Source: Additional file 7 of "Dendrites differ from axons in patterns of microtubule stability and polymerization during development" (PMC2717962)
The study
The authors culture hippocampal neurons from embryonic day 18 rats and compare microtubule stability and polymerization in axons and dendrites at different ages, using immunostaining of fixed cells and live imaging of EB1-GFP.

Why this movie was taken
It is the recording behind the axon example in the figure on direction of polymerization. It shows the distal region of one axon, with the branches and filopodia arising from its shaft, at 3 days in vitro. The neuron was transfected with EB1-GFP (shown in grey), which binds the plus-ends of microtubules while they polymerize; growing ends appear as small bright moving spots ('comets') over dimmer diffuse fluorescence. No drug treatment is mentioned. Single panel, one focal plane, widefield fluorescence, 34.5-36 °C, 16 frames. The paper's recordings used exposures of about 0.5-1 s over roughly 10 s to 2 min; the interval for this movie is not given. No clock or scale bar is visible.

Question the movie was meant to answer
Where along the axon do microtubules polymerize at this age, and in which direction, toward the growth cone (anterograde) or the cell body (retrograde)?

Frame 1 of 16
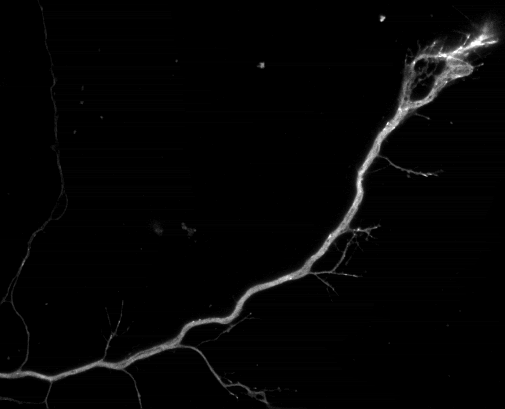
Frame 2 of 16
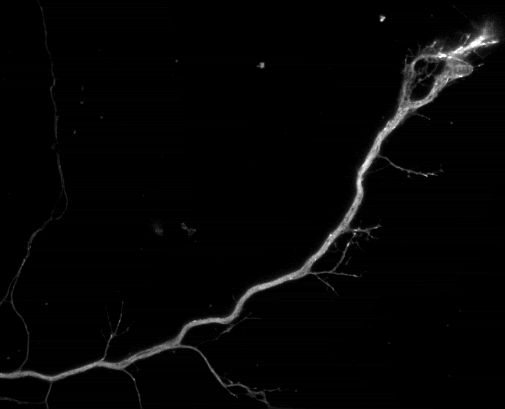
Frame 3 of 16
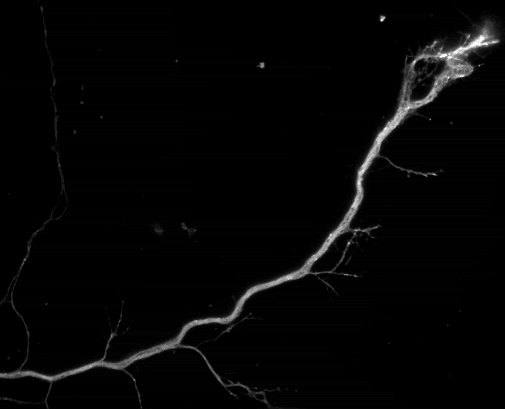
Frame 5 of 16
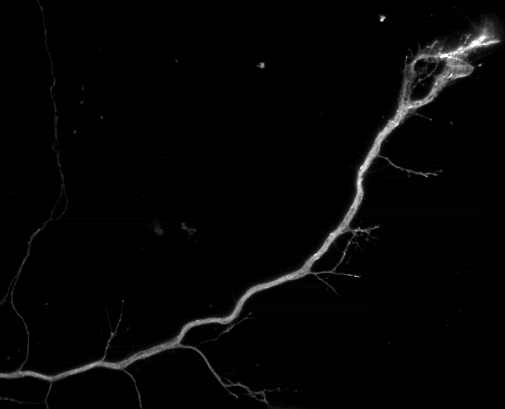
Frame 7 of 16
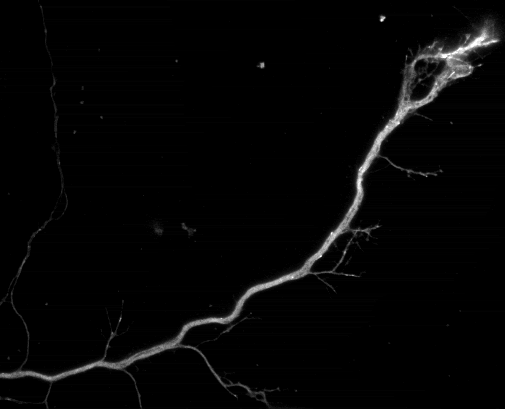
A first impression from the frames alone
All traced retrograde ends lie in the distal shaft and neck. Frames: three EB1-GFP spots step repeatedly toward the cell body (bend, clearest in frames 2-8; between collaterals, frames 1-11; neck edge, frames 5-10). None was traced on the proximal shaft or in a side branch. Established: young axons can contain a minority of plus-ends pointing toward the cell body. Inference: reversed microtubules may arise near the cone or persist there until cleared. One possible source is a microtubule that bends back inside a cone that is not advancing and grows into the neck. Three ends in one axon could cluster by chance, and faint proximal ends could have been missed.

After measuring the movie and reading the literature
Backward-growing microtubules near an axon's growing tip
In one young axon, 3 of about 14 growing microtubule ends tracked along the shaft move back toward the cell body, all in the last stretch before the growth cone, but three are too few to show clustering, and backward-growing ends near growth cones have been reported before.

The question was whether growing microtubule ends that point the wrong way, toward the cell body, occur only near the tip of this 3-day axon. What cannot be shown comes first: three retrograde ends among about fourteen shaft tracks in one axon do not establish clustering (p = 0.19), the boundary was chosen afterwards, and the whole field is distal axon.

The three ends are there. A whole-shaft kymograph shows three lines sloping against the majority: at the bend, between the collaterals and in the neck. Lane kymographs and frame-by-frame positions agree, and the bend comet can be followed by eye. The field does not drift. Against shuffles of the whole shaft only the bend track stands out; local shuffles support all three (p at most 0.017).

The absence further back is partly real. Artificial retrograde comets as bright as the bend and neck ones were recovered at 27 of 28 proximal sites, but at only 20 of 28 when dimmed to the local shaft, and ones as faint as the middle comet at 14 of 28. Branches and the thin neighbouring neurite gave 20 anterograde and 2 weak, unconvincing retrograde calls.

The suggested source, a microtubule bent back in a stalled cone, is untested. No comet was seen turning, and two of three tracks begin well behind the cone. A thin process folded along the upper-left edge, where all three lie, cannot be excluded, although anterograde comets share that edge.

In other axon movies, the 1-day shaft has clear retrograde comets. One 15-day recording has none clear; the other has one backward trace inside a cone that is changing shape, which I cannot assign. A one-sided arrangement in the 1-day shaft looked strong but weakened once detections of the same comet were linked, and such segregation is already published in early neurites.

The source paper reports a retrograde minority as a percentage, but its tracing of this very axon shows only anterograde arrows. That is a small correction to the figure, not a contradiction of its percentages.

A near-cone position of retrograde comets is already in print: a zebrafish study plots origins by distance from the cone and cites earlier reports of a distal excess. A Drosophila study finds no change in orientation along the axon. I judge the observation real, its clustering unproven, its cause undetermined and its theme known.

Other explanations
Tests the mechanism needs and that cannot be run here: many 3-day axons, a membrane marker, a tubulin label, longer recordings.
(a) A microtubule bent back inside a non-advancing cone (first reader). For: the neck track starts at the base of the looped cone. Against: no comet was seen turning, and the middle and bend tracks begin well behind the cone. About 10%, for the neck track only.
(b) A thin process folded back along the upper-left edge. For: all three lie on that side, the bend comet at the very outline. Against: anterograde comets use the same edge (A381 at -0.85) and no second outline is visible. About 10%; widefield cannot exclude it.
(c) Noise or chance linking. For: the middle and neck scores lie within the whole-shaft shuffle range. Against: continuous lines and local shuffles p at most 0.017. Under 5% each.
(d) Faint proximal retrograde ends missed: possible.
(e) Vesicle or aggregate transport: speeds are like the anterograde comets (0.7-1.5 vs 0.7-1.2 px/frame); unlikely, but EB1-GFP alone does not exclude it.

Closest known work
Nearest: PMC5397401 (opened), zebrafish sensory axons with EB3-GFP, 4-6% retrograde. It plots retrograde origins against distance from the growth cone (within 10 um in terminal branches: 50% in wild type, about 70-77% after Calsyntenin-1 loss) and cites Stepanova 2003 and Ma 2004 (not opened) for more retrograde comets in distal axon near cones. Same: near-cone position. Differs: species, in vivo, sample size; it also saw retrograde comets proximally. Left as new: only that this axon's published tracing omits three.
PMC9550224 (opened): Drosophila axons; orientation does not change with distance from the tip, against a general distal excess.
PMC12718633 (opened): rat hippocampal neurons; opposite orientations laterally segregated in early neurites; stage 3 axons sometimes keep a minus-end-out bundle near the soma, the opposite end from this claim.
PMC4947180 (opened): under 4-5% retrograde in control hippocampal axons, proximal axons imaged.
PMC9635824 (opened): about 30% plus-end-in in early neurites; no cone-distance result in the passages read.
PMC5746200 and PMC4739764: seen in search only.

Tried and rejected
Whole-shaft scoring with frame shuffles: bright comets inflate the null and only the bend track stands out; replaced by local shuffles. Distal clustering on the shaft: not significant. Adding branches gives p = 0.006, but the regions were post hoc and branches are another compartment. Extra retrograde ends in branches or cone arms: none convincing. The strong one-sided bias in S3 weakened after linking. My earlier statement that S6 has no backward trace was too broad. A check failed on an endpoint and was rerun as a check.

